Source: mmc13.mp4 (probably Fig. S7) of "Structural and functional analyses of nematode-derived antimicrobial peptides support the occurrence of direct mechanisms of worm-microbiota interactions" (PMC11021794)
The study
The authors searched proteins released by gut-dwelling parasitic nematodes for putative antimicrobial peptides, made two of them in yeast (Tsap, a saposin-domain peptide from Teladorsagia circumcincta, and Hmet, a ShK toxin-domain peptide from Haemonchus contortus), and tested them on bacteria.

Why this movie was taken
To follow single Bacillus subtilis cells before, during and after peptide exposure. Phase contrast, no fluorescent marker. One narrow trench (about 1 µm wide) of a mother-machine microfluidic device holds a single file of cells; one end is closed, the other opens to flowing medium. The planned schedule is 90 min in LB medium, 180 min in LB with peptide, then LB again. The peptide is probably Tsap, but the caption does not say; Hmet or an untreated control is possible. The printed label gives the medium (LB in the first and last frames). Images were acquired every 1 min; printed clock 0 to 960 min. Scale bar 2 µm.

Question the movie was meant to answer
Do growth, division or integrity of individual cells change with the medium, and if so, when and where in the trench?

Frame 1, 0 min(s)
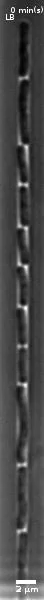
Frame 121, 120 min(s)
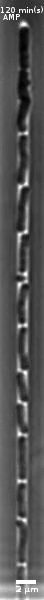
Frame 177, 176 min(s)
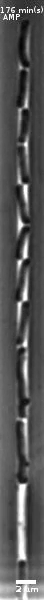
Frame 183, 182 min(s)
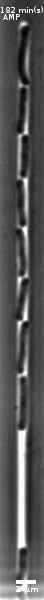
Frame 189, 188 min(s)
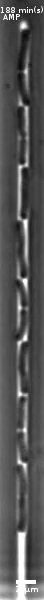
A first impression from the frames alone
The defects and most peptide-phase losses may trace to one abnormal pre-peptide founder cell. Seen: at 54 min, in LB, the closed-end rod is about 10.5-11 µm long, and by 60-82 min the end cell is thick and bent. Inference: with a 20 min doubling and outward flow, one 11 µm cell at 54 min yields almost 30 µm of file by 82 min. The off-centre minicell (13 µm from the closed end at 100 min), the knobbed cell and its wavy neighbours back-project into that clone. If so, the minicell, knobs, wavy shape, slow growth and lysis are one inherited defect that began before the peptide, and the apparent peptide-phase cluster of deaths is one clonal event. Smooth relatives from the same clone then show that the defect is partitioned and not shared by all.

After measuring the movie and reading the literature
A pre-peptide bend, not one founder, links losses
Every cell in this dead-end trench soon descends from the cell at its closed end, so a shared 54-minute ancestor explains nothing; but in this one trench three of the four cell-loss steps during peptide fell in one branch of a cell that had bent before the peptide arrived.

The clean test of this idea, many peptide and PBS trenches scored by branch, cannot be run: there is one trench here, one Hmet movie without the sequence, and no PBS movie. A weaker test went against it: two later end-cell bends of similar strength, both in LB, were followed by no interior loss.

The trench holds one file of B. subtilis fed by growth from its closed end. Septa persist, so the oldest septum between two cells dates their last common ancestor.

The 54-min rod is real, 10.8 µm, but about to divide: its septum is faint at 54 and clear at 56 min. The same end lineage reaches 10-11 µm at 44, 54 and 64 min and 12-13 µm at 278, 342 and 922 min. Its tip was thickening before 54 min. The clone doubles every 19.8 min, spans 29 µm at 82 min as predicted, and is the whole file by 100 min. Smooth and defective cells alike descend from it, as the device dictates.

The pedigree rejects a single defect. The minicell lies outside the septum born at 78 min, and the 162-164 min loss lies outside the septum born at 106 min.

A narrower link is seen. The closed-end cell bent in LB, clear from about 62-66 min. A pimple appeared on the elbow at 90-92 min, with the AMP label, and moved outward to about row 68 by 116 min. Division at 120 min gave it to the outer daughter. By 150 min that branch had three cells: knobbed, wavy-inner and wavy-outer. Wavy-inner vanished at 174-176 min, then the two knobbed daughters at 178-180 and 180-182. So 3 of 4 peptide-phase loss steps, and 2 of the branch's 3 cells, fall here, against 0 of about 8 cells nearer the closed end. Wavy-outer was not lost. The inner knobbed cell elongated at about half rate, but the branch as a whole grew normally.

Untested are the cause of the bend, its link to the bump, whether the losses are lysis, and whether lesion, peptide or contact between neighbours caused them. Lost cells were adjacent, so kinship and position cannot be separated. Losses also occur in LB: a 33 px interior void at 696 min and a closed-end cell that faded at 326-342 min. The paper counts lysis in PBS too and, in what I read, does not discuss kin clustering. Pre-stress predisposition of sublineages is known in E. coli; this is at most a single new case.

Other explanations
A. One inherited defect from the 54-min cell explains everything (0.05). For: all cells descend from it. Against: so do all smooth cells; 1 of 4 losses and the minicell lie in sister branches; its length recurs at 278, 342 and 922 min.
B. Peptide alone causes knobs and losses (about 0.3). For: the first pimple coincides with the AMP label; 4 of the 5 interior loss steps seen in 960 min fall in the AMP phase; the paper reports more lysis than in PBS. Against: bend and thick tip precede the label; 0 of about 8 inner cells lost; one interior loss is in LB (696 min).
C. Position or contact: neighbours vanish in order from outside inward once a void opens (about 0.3, can combine). For: order at 174-182 min. Against: the 164 void closed without spreading.
D. Ejection or escape through the shallow side trench rather than lysis (about 0.1). For: no clear ghosts at 2-min steps. Against: the outermost cell stays put at 176-182; specks beside the void at 182 suggest debris.
E. Optical or tracking artefact (under 0.05). Elbow and knob keep their shape for tens of minutes and move with the growing cells.

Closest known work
Nearest opened: PMC3527273 (opened in part). E. coli under low streptomycin; survival and death differ between sublineages and trace to asymmetric divisions before stress. Same: pre-stress predisposition, kin-clustered death. Differs: organism, drug, replicated trees, no visible shape lesion. Left as new: only a visible bend before treatment followed by a bump handed to the branch where most losses fall, seen once.
PMC5938360 (opened in part): all cells in a mother-machine channel are clones of the dead-end mother cell. Same: this fully covers the shared-founder claim. Differs: E. coli, no inherited lesion or peptide in the passages read.
PMC6147132 (search opening only): E. coli minicells as damage disposal; bears on the minicell only.
PMC8782873 (search opening only): B. subtilis MreB depletion, shape loss and lysis; genetic cause.

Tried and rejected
Two early void detectors missed the obvious 164-190 min voids and were discarded; a third found them but also flagged bright slivers beside tilted cells. The full-width version in a check is used. It is unreliable for mmc12, where the empty closed end dominates; mmc12 losses were read by eye. Automatic closed-end length in mmc12 was discarded for the same reason. Fits between tracks 224/233 and 233/204 were not used (constriction or short intervals). The bend measure is a centreline deviation over at most 36 px; the threshold is its own 66-88 min median, and only 3 episodes of three or more frames reach it, including the reference period itself. The edge-peak bump track switches features at 98 min; later positions are by eye.

